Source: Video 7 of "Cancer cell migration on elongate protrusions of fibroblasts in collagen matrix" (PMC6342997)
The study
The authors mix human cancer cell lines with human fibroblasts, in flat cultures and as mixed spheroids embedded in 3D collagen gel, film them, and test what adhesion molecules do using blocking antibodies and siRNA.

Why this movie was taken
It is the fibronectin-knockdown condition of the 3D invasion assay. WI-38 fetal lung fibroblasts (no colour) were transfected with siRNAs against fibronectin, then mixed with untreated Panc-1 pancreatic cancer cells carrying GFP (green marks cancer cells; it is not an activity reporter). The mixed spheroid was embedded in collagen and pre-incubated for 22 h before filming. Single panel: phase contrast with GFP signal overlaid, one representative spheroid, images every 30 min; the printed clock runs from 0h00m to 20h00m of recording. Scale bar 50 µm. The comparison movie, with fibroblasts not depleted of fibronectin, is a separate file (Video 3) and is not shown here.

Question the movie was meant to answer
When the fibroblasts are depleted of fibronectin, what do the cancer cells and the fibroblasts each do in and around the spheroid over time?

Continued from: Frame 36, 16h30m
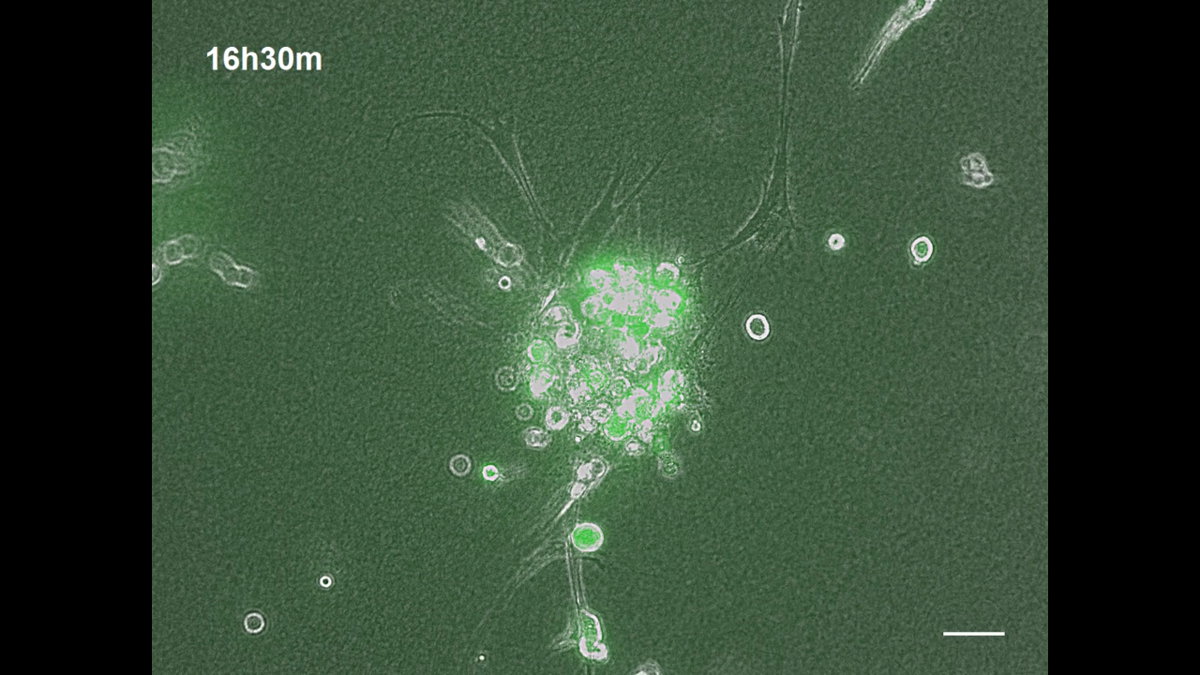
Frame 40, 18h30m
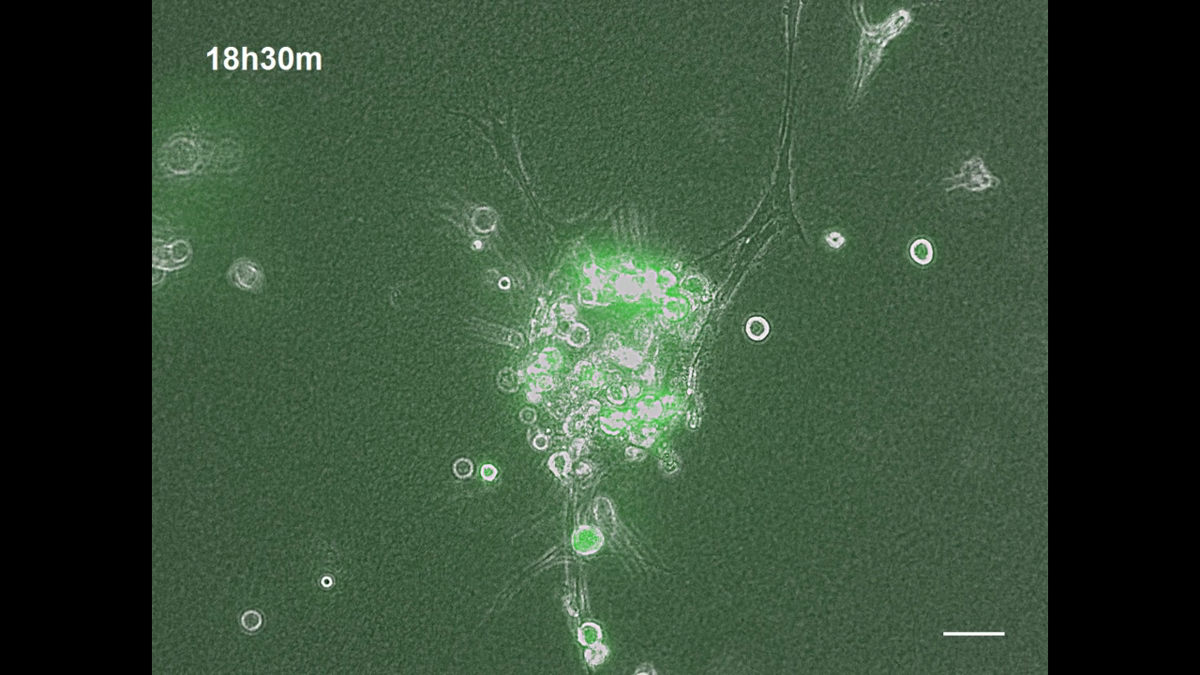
A third fibroblast now pulls free of the spheroid without a visible cancer cell attached. The spindle at the bundle's base abandons its lower-left direction by 17h00m and separates into several bodies, so what I called one unlabelled cell was probably more than one. One GFP-negative cell turns outward along the other side of the bundle; its rounded rear is clear of the mass by 17h30m and its front fans out beside the stationary round GFP-positive cell. Its neighbours stay at the spheroid's edge, consistent with weak mechanical coupling.

The earlier upper-left escapee advances its rear another 35 µm or so, mostly in the last hour. Meanwhile, the bent upper-left process loses roughly 50 µm and its neighbour disappears, while fibroblast strands become prominent along the right flank.

The Panc-1 cells draw into two denser clusters with a looser zone between, probably reflecting cohesion, and none follows these routes. The original follower barely advances and rounds up. The unlabelled body that met it climbs about 30 µm back along the strand toward the spheroid and leaves it behind, so even direct contact does not make the pair move together. The bright body at the follower's outer tip becomes more distinct; it could be a bleb, a daughter or a neighbouring cell.

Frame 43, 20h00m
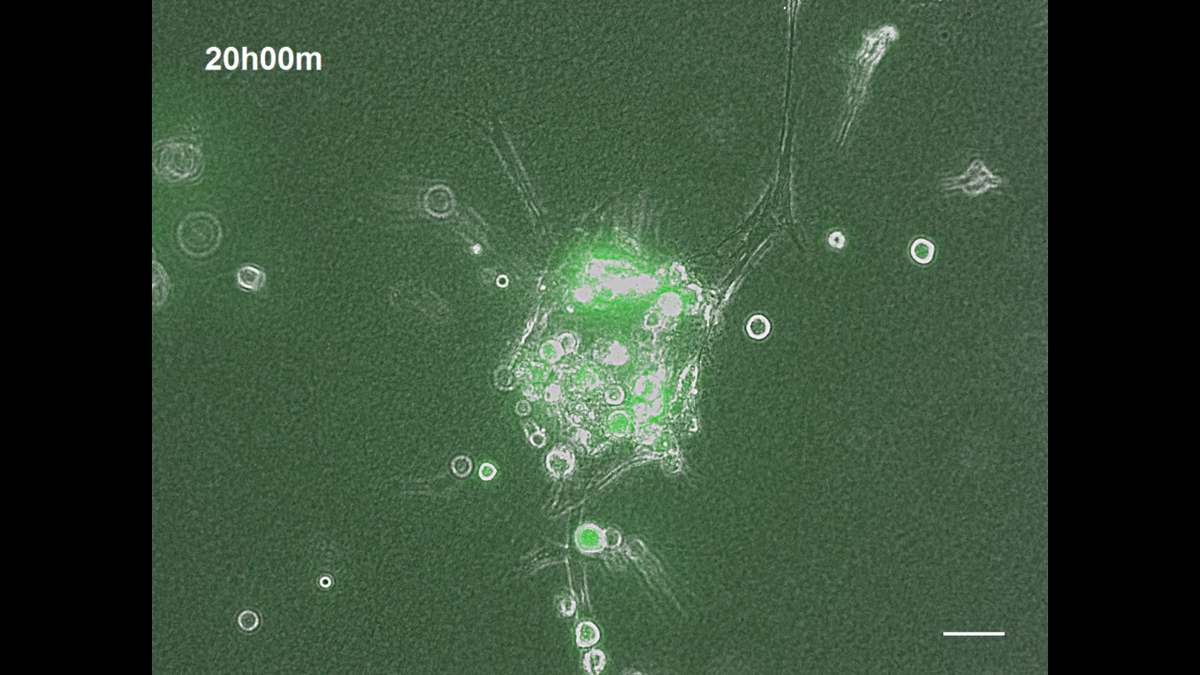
Fibroblasts keep dispersing to the end of the recording while the cancer cells stay behind. The upper-left escapee's rear moves about 40 µm further out, and the third escapee passes the stationary round GFP-positive cell. Beside the left flank, a faint GFP-negative spindle also moves outward, probably a fourth departure. Other fibroblasts spread along the lower margin after 19h00m, forming a strand that arcs from its right corner toward the bundle, so they also wrap the spheroid.

No Panc-1 cell clearly joins them. A cell at the bundle's base, of uncertain identity, tapers outward at 19h30m, then rounds up by 20h00m, again showing a short-lived hold. The upper cancer cluster stays compact, but the lower one loosens into individual rounded cells, so my idea of lasting two-cluster cohesion was too simple. The original follower stays put; its companion now looks like a separate round cell, making a bleb less likely.

Fibroblast invasion thus persists with rare following, which fits fibronectin-dependent coupling, but the claim needs the undepleted control.

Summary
Fibroblasts probably invade by gripping collagen at the front and releasing at the rear, and cancer cells can use them or their tracks only if they hold on. After fibronectin siRNA, GFP-negative processes already radiate from the spheroid at 0h00m, and they lengthen, branch and partly withdraw over 20 h. One Panc-1 cell leaves along the lower fibroblast bundle by 3h30m, pauses near the fork at about 5h30m, resumes by 7h30m, then nearly stops after 9h30m. A second stretches along the upper right process at 11h30m but retracts by 13h30m while that process stays in place.

Fibroblasts, by contrast, detach without visible cancer cells: one by 9h00m, another by 16h00m, a third by 17h30m and probably a fourth by 19h30m. An unlabelled body even meets the stalled follower by 16h00m, then moves off along the strand without it. Nearly all the remaining Panc-1 cells stay in the mass, which becomes looser, with more individually rounded cells, while fibroblast strands line its margin. Invasion and following thus largely come apart.

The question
In this spheroid, fibronectin-depleted fibroblasts still extend, migrate and escape, whereas most cancer cells remain behind. The 0h00m and 9h30m frames show fibroblast invasion and a departure without a visible cancer cell; 16h30m and 20h00m show further departures with the cancer mass left in place. The 5h30m frame shows the exception, a Panc-1 cell on the bundle, so following is rare rather than abolished. It is not simply that the cancer cells cannot move: one isolated Panc-1 cell migrates with no visible fibroblast until about 15h30m.

In the comparison movie with undepleted fibroblasts (Video 3), several GFP-positive cells spread outside the mass from the start and move outward along different fibroblast strands. The contrast supports fibronectin-dependent coupling. In other work, liver cancer cells and fibronectin-null fibroblasts grow apart in co-culture (PMC9379399). Still, this compares one spheroid with another, larger one after a slightly different pre-incubation, and residual or serum fibronectin is unknown. Weaker traction could also contribute, since fibronectin-deficient mouse fibroblasts contract collagen less although they keep collagen-binding integrins (PMC6413635).

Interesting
First, the successful follower moves in bouts, slowing beside the round cell, then stalling further along the bundle. Local adhesion or collagen confinement could set its pace. I am confident of the bouts, unsure of the cause; 3D imaging with labelled fibroblast membranes, collagen and residual fibronectin would separate crawling on a fibroblast, in a track or being carried.

Second, Panc-1 cells become looser and rounder, especially in the lower spheroid by 20h00m. Losing fibroblast-derived matrix might weaken their spreading or contacts, but stress, death or fibroblast departure could do likewise. I am moderately sure of the change; E-cadherin staining, viability dyes and added fibronectin could test it.

Third, fibroblast strands line the right and lower margins late. They could contain the cancer cells or simply be passing over them. Confidence that they enclose the mass is low, given overlap in depth; confocal imaging and laser cutting of strands, watching for margin recoil, would help.

